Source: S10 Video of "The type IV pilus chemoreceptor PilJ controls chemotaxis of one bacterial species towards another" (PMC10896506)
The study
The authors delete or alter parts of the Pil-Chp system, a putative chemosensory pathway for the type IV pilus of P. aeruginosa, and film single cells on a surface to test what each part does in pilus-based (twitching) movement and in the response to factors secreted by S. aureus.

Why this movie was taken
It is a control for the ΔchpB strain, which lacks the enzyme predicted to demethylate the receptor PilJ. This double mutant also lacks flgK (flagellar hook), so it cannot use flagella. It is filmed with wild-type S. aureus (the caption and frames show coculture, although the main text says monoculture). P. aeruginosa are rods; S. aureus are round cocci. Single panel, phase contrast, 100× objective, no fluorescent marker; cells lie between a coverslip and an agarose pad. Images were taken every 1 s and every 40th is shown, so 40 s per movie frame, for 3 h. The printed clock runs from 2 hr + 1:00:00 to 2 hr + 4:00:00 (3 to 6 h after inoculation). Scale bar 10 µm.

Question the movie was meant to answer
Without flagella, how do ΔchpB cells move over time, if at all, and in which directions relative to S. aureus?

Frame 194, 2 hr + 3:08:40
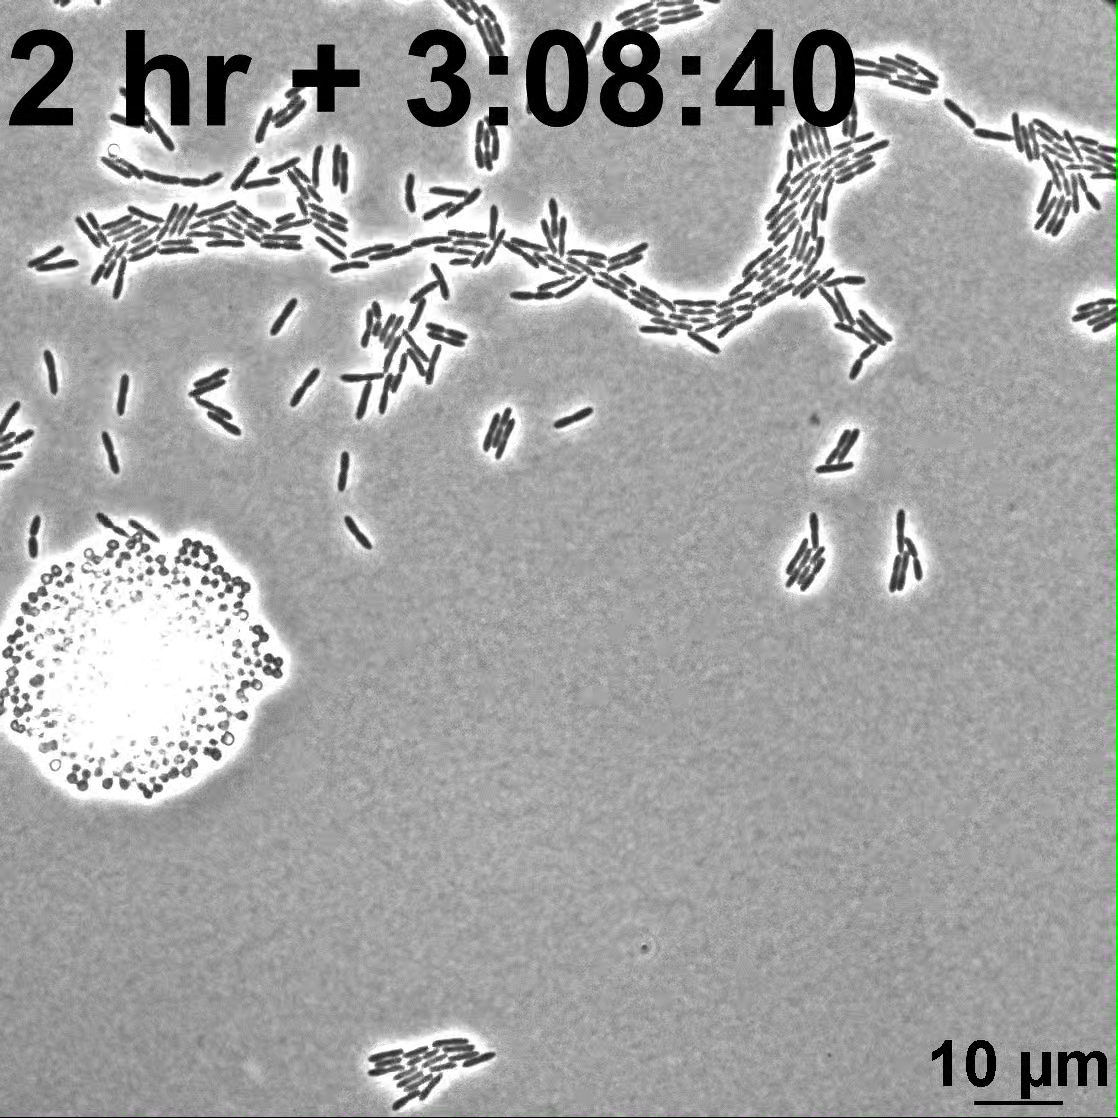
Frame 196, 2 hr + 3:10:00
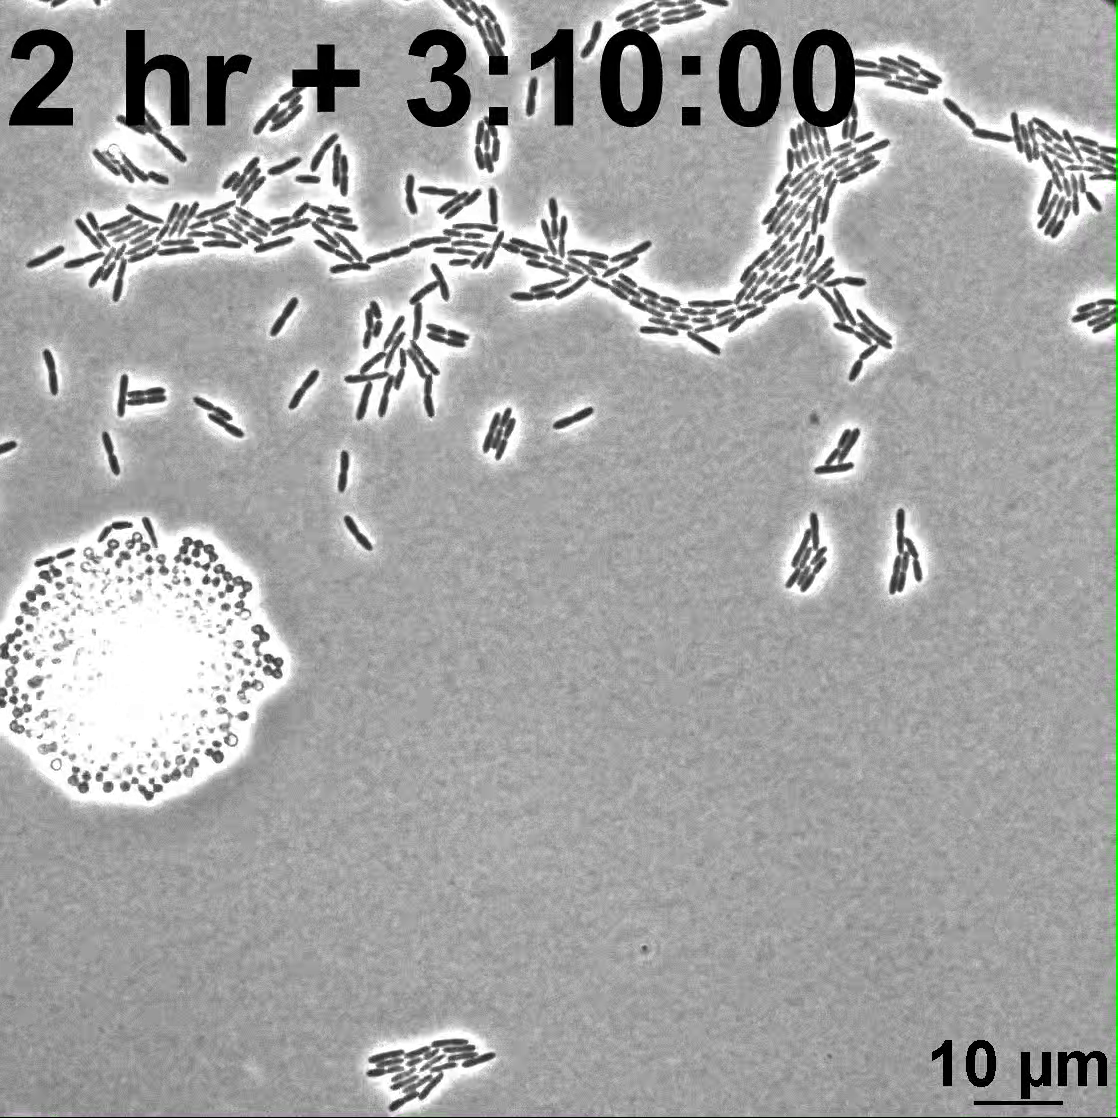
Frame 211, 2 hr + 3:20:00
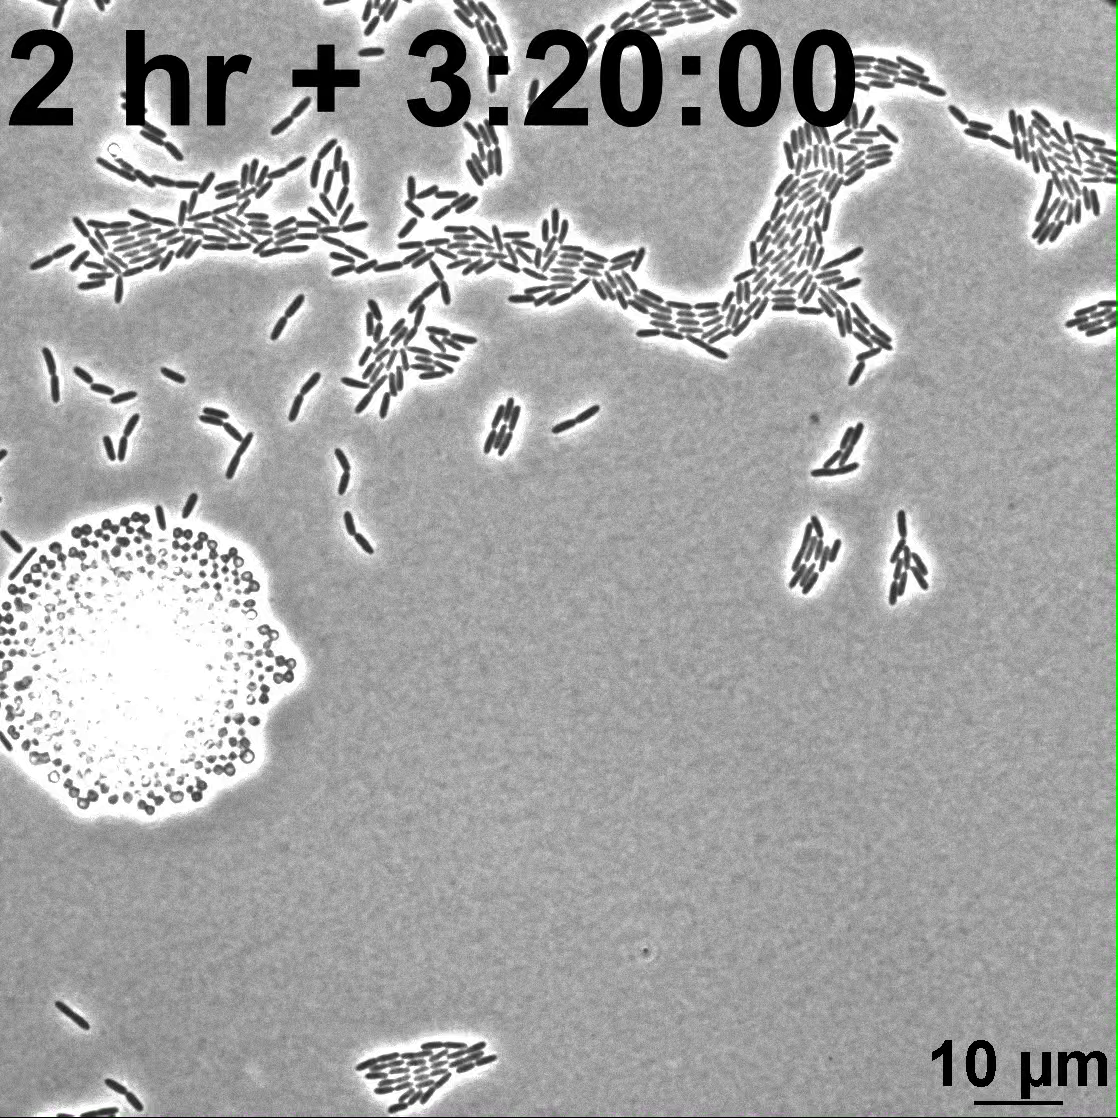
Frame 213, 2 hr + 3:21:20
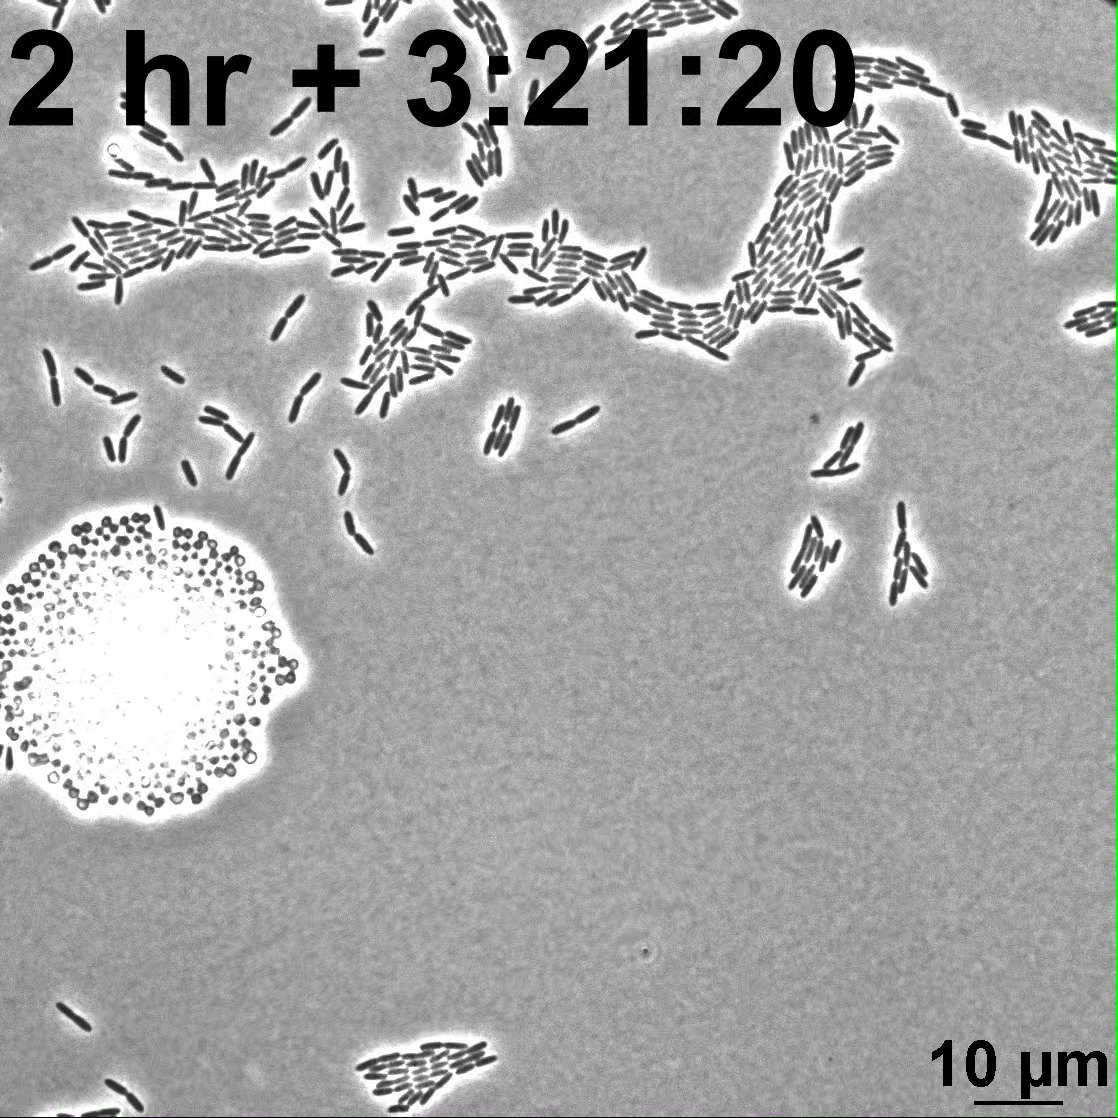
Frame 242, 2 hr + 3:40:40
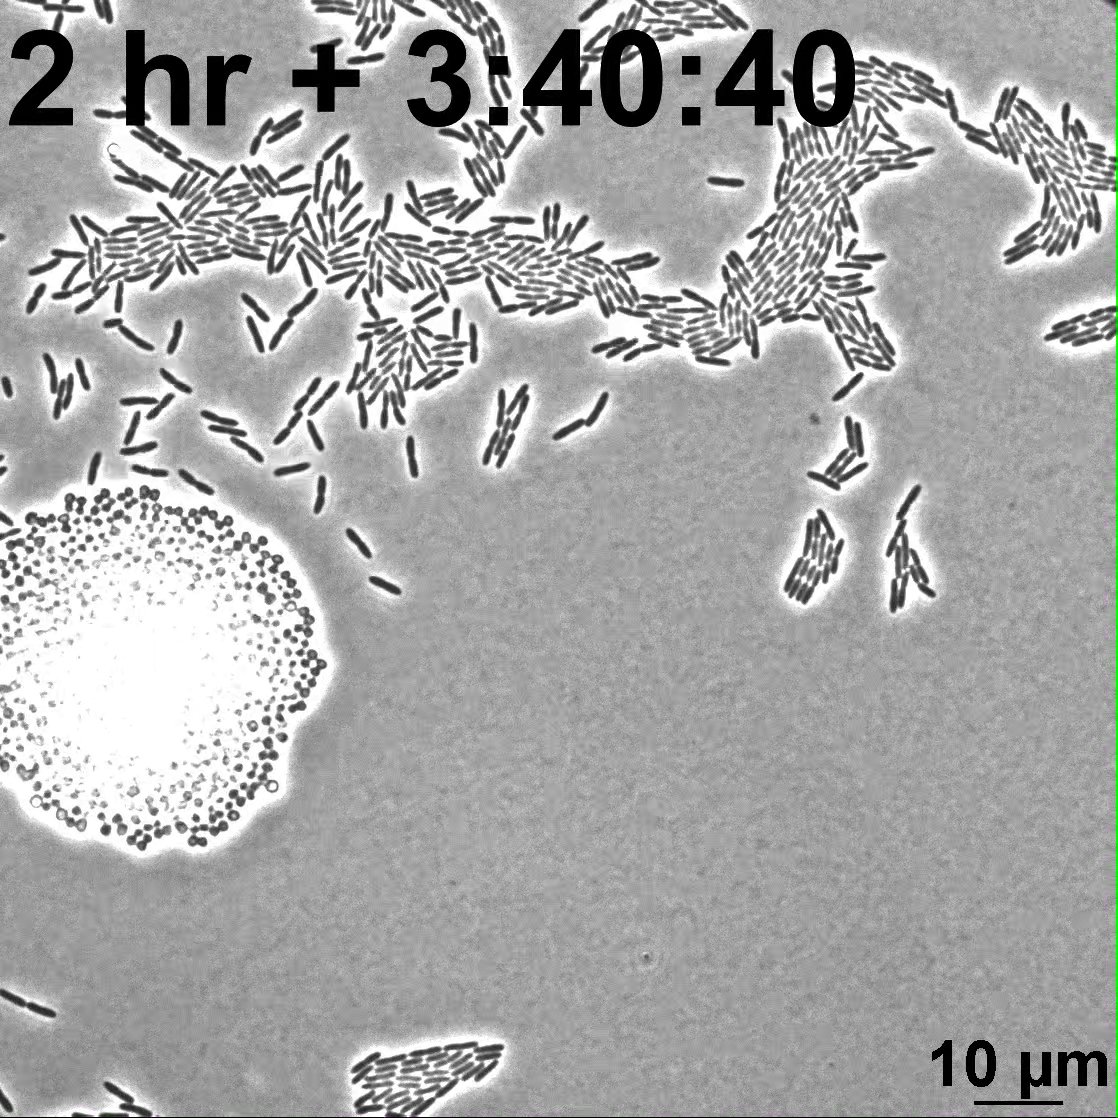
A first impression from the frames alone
Single-cell shedding is one-sided, with the empty bay between the colony's arms as an internal comparison. Seen: from about 2:52 the part of the colony nearest the cocci frays into single rods. The flank farther along stays a smooth aligned raft. The bay enclosed by the arms stays almost empty although dense rods border it on several sides; one rod appears there by 3:34 and stays put, and a few more appear only near the end. If rods simply spread from crowded edges, the bay should fill about as readily as the ground toward S. aureus. Inference: proximity to the cocci may loosen cohesion or bias movement even without ChpB. Alternatives are local differences in surface wetness, or the history of the teardrop packet that seeded that side.

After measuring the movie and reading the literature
Single rods near staph; empty bay proves nothing
In one film, flagellum-less ΔchpB Pseudomonas that have left the colony are more often single near the Staphylococcus colony than far from it (8 of 9 frames measured), but rods leave on other sides too, the cause is untested, and the empty bay is no comparison because ΔchpB alone also leaves bare bays.

What fails first. Shedding is not one-sided: at frames 172-176 the far right arm releases packets that stop about 65 µm from the cocci, and at frame 271, 9 of 11 far detached objects are single or paired. The bay is no internal comparison: ΔchpB alone, with no S. aureus, leaves the same bare C-shaped bay and smooth flanks. And the causal tests, matched fields without S. aureus and a supernatant source, cannot be run on these files.

What is seen. The near ground was seeded by a teardrop packet that parts from the colony at frame 166 and breaks up by about frame 186. Some later filling can be growth: rod area there doubles in 38 min over frames 186-240, against 47 min in far packets. Because rods near S. aureus are also off the colony, I counted detached objects only. Single or paired rods are commoner within 20 µm of the S. aureus rim than beyond 40 µm in 8 of 9 frames, for example 12/20 against 0/25 at frame 200 and 24/42 against 4/41 at frame 258. Frame 176, before the break-up, shows the reverse, 2/7 against 11/30. These frames share lineages: it is one near packet in one field.

Other movies give mixed support. ΔchpB with S. aureus (S4) shows the excess in 5 of 8 scorable frames, equality in one (17/34 against 24/46) and reversal in two early ones. ΔchpB alone (S3) stays mostly in packs (5/28 at its end), and mock S. aureus positions there seldom reach the near values of the main movie. Yet wild type alone (S1) reaches 24/33 late, so S. aureus is not required for rods to become single. The receptor-blind strain of S18 also shows near singles (6/17 against 20/146 at frame 271; few objects), which speaks against sensing through PilJ as the cause.

The source paper says ΔchpB moves as clusters in all directions without bias, and that the double mutant phenocopies it; no figure I opened plots the double mutant. Wild type is known to change from rafts to single cells near S. aureus, and starts single-cell movement even when Agr-regulated factors are missing.

I give about 50% to a real loosening near S. aureus in these two ΔchpB movies, cause untested; about 30% to seed history and growth; about 15% to a physical effect of the mound. Direction was not measured. What is left as new is a small count for one mutant background.

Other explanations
1. Seed history and growth without an S. aureus effect (about 30%). For: essentially one near packet; gap growth close to far-packet growth until frame 240; early and equal frames in S4. Against: far packets of the same age stay rafts; later S4 frames.
2. Physical effect of the S. aureus mound (liquid film, pad lifted, cells spread along the rim), about 15%; a form of closeness that needs no sensing. For: S18 shows near singles too (few objects). Not measured directly.
3. Colony age: singles late everywhere, as in S1 (24/33) and far objects here at frame 271 (9/11). Explains the end of the film, not frames 186-258.
4. Bay only: packs leave from convex arm tips, so concave bays fill last (about 80% for the bay). ΔchpB alone (S3) has a bare C-shaped bay and smooth flanks.
5. Segmentation or display artefact (under 5%): singles plain by eye.

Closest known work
Nearest, opened: PMC6910820 (Limoli et al. 2019). Wild type leaves rafts as single cells as it nears S. aureus and moves toward it; single-cell movement still starts with S. aureus ΔagrBDCA, with less directedness. Same: raft-to-single change near S. aureus, and single-cell exit separable from direction. Left as new: only a within-field count for ΔchpB ΔflgK and ΔchpB, one movie each.
PMC10896506 (source, opened): ΔchpB moves in groups without bias to S. aureus.
PMC10802355 (opened): S. aureus surfactants enable flagella-dependent spreading; these cells lack flgK.
PMC11389416 (abstract only): pilus-driven attraction and invasion.

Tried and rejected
Per-edge-length facing/away counts: colony outline unstable, dropped. Automated bay counts (3 at frame 240, 15 at 271): include partly detached wall rods; counted by eye instead. Automatic S. aureus outline failed. Whole-field free fractions overlap: ΔchpB monoculture 0.07-0.24, S4 0.04-0.19; they do not support an S. aureus effect. S1 frame 95 in a check gave an impossible count (4124 rods). First distance profile confounded by distance from the colony; replaced by a check. S18, earlier judged too sparse, was then measured.

